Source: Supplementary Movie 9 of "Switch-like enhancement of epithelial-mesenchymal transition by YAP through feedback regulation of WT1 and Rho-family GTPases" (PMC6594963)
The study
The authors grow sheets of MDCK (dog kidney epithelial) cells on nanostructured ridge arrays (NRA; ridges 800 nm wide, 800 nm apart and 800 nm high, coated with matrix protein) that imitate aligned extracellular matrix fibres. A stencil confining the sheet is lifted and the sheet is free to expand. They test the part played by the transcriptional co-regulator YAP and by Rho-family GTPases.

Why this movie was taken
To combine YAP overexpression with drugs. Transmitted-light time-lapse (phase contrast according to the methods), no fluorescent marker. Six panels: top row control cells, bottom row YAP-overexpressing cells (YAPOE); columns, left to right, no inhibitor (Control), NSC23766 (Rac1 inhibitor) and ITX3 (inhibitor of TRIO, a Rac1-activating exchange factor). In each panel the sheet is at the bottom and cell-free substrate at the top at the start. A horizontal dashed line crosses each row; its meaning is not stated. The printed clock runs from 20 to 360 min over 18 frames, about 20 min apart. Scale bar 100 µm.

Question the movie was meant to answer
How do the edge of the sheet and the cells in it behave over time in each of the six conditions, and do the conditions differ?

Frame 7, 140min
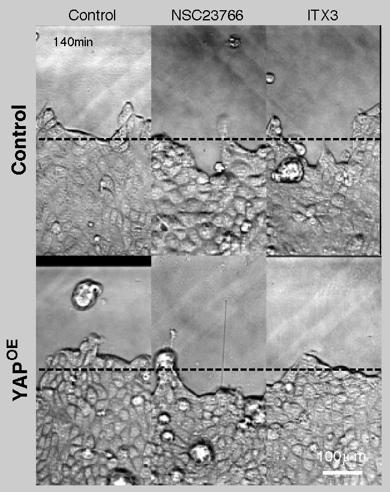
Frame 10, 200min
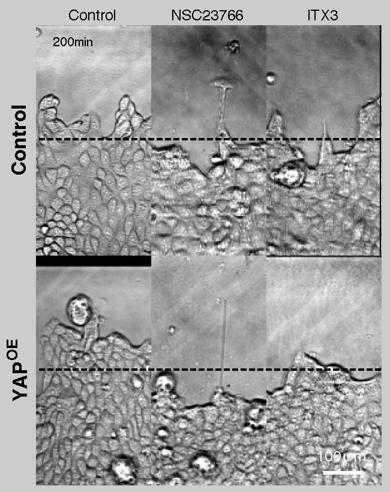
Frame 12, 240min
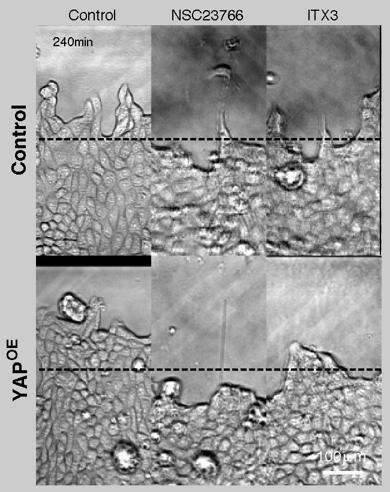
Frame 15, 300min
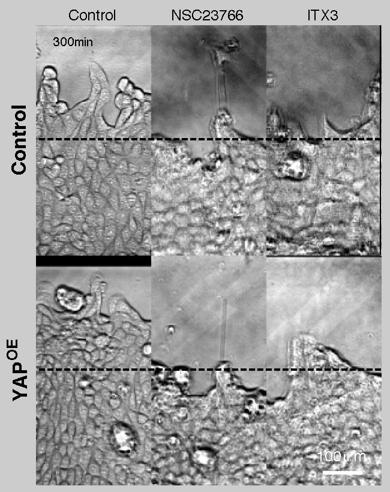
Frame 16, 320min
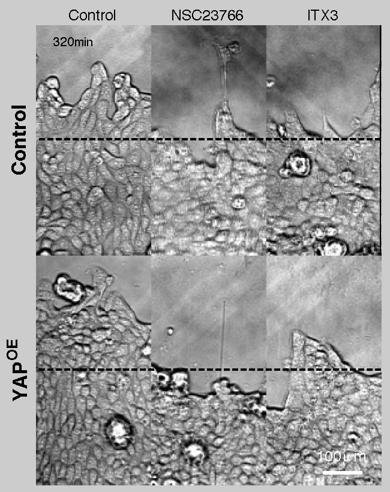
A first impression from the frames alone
A lamella outruns its cell under Rac1 inhibition and appears to break free while still travelling. Seen: a faint protrusion becomes a fan on a stalk, runs far ahead on thin strands and shows a free tail by 360 min while most of the margin stays behind. Established: lamella fragments of some other cell types can crawl without a nucleus, and Rac1 normally supports lamellipodia. Inference: this may be a motile cytoplast-like fragment driven by residual Rac1 or by another route such as Cdc42 or RhoG, with failed rear retraction and poor force transfer to the sheet. Its persistence along one axis could reflect ridge guidance. A missed thin tether or an attached thin cell remains possible.

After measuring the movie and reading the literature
Lone front pulls away from a drug-slowed sheet
In one kidney cell sheet slowed by a Rac1-blocking drug, a single fan-shaped front crawled well over 100 micrometres ahead on thin strands and looked detached in the last frame; whether it was a whole cell leaving the sheet, as the paper shows without the drug, or a piece without a nucleus cannot be settled from this movie.

What cannot be tested comes first: nothing in this movie marks the nucleus or membrane, so neither 'whole cell' nor 'fragment' can be proven, and there is one event.

In the Control + NSC23766 panel a faint protrusion leaves the lip beside the notch from about 100-120 min, becomes a fan on a stalk and travels straight up, presumably along the ridges. Its edge averages 62 µm/h from 140 to 280 min, fast then slower, without drift of the field. The paper's mean for such marginal cells is about 14 µm/h, though a cell average and a front speed are not the same quantity. From 300 min the fan merges with debris and was not tracked.

Detachment is weakly shown. Strands bridge the gap at 340 min; at 360 min the same test is at noise for about 6 px (15 µm). But two rows below are again above noise, and the test also missed strands at 240 min that are visible later. The frame is compressed. A surviving tether is possible.

Whole cell or fragment? I favour a whole cell, at about 60%. The fan gains contrast sixfold between 160 and 240 min while debris and droplet controls do not, and it is as large as a cell. In the paper's Movie 4, drug-free tip cells on ridges are drawn out on threads that snap, which the authors count as dissemination. Against this, a direct check went partly the wrong way: the base also gained contrast and kept much of it, so no clean movement of bulk into the fan is seen, and the tapered base recoiled at 240-260 min. The area comparison with Movie 4 was too scattered to help, and fan area depends on the segmentation. Departure by 6 h is also early relative to the published counts.

A pinched-off fragment stays possible. Leader-cell fragmentation after Rac-pathway loss has a precedent in C. elegans, where a nuclear label proved it.

Rac1 inhibition cannot be named as the cause: the event is in 1 of 3 Control + NSC23766 panels, with attached blunt fingers in Movies 8 and 10, and similar departures occur without the drug. The paper's figures for this experiment, Fig. 5c and Supplementary Fig. 14, plot speeds only. What is left is a single early, fast departing front in a slowed sheet. The authors' 5-min frames and a nuclear label would decide it.

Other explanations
(a) Anucleate fragment pinched off from the base cell, about 20%. For: base keeps its contrast and recoils, stalk thins, no nucleus visible. Against: high-contrast fan as large as a cell; whole-cell departures on ridges in Movie 4. Untested: nucleus, membrane continuity. (b) Long protrusion of a cell still attached by an undetected process, about 18%. For: strands persist to frame 17; gap in one compressed frame; rows 84-86 in frame 18 above null; the test misses strands in frame 12. Against: rows 78-82 in frame 18 at null where frame 17 is positive. (c) Debris or drift, about 2%: fan starts at the sheet, changes shape and moves well over 100 µm while background and debris are nearly still. Separate question, Rac1 inhibition as cause: not supported, 1 of 3 NSC panels, no rate comparison, no washout or other Rac1 perturbation.

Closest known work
Nearest for the favoured reading: PMC6594963 (source, opened): same cells and ridges, tip cells disseminate; differs in that none is described under NSC23766. Nearest for the fragment reading: PMC10723291 (opened, passages): loss of the Rac1 orthologue ced-10 or its GEF complex makes the C. elegans distal tip leader cell fragment, nucleus in only one part (19/19 bifurcated gonads with the nuclear tag), and the enucleate patch can lead growth; it cites fragmentation after Rac1 loss in mammalian cells. Differs: in vivo, non-protrusive cell, genetic loss, nuclear marker. Abstract only, not opened: PMC7842913 (BepC host-cell fragmentation after failed rear retraction), PMC3522597 (CD82: long tails, lower Rac1 activity), PMC7500557 (nucleus may be dispensable for 1D/2D migration), PMC5206284 (model of lamellipodial fragments). What is left as new: one instance of an early, fast departing front in a Rac1-inhibited MDCK sheet on ridges.

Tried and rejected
Drift and debris motion rejected. Row-threshold front detection failed, picking up a background streak and debris. Automatic margin trace confounded by the dashed line, so 'most of the margin stays behind' is visual. Frame 7 fan energy in a check invalid (dashed line in null box). Fan-versus-base contrast with focus controls: focus excluded, but the base also rose, against my bulk-transfer argument. The notch-speck focus control was unusable (frame 12 value 88.8). Movie 4 cell-area comparison too scattered to discriminate. Constant-area claim withdrawn as method-dependent. Cell width by autocorrelation inconclusive in x. Movie 1 could not be opened, so 5-min frames and isolated-cell controls were not seen.

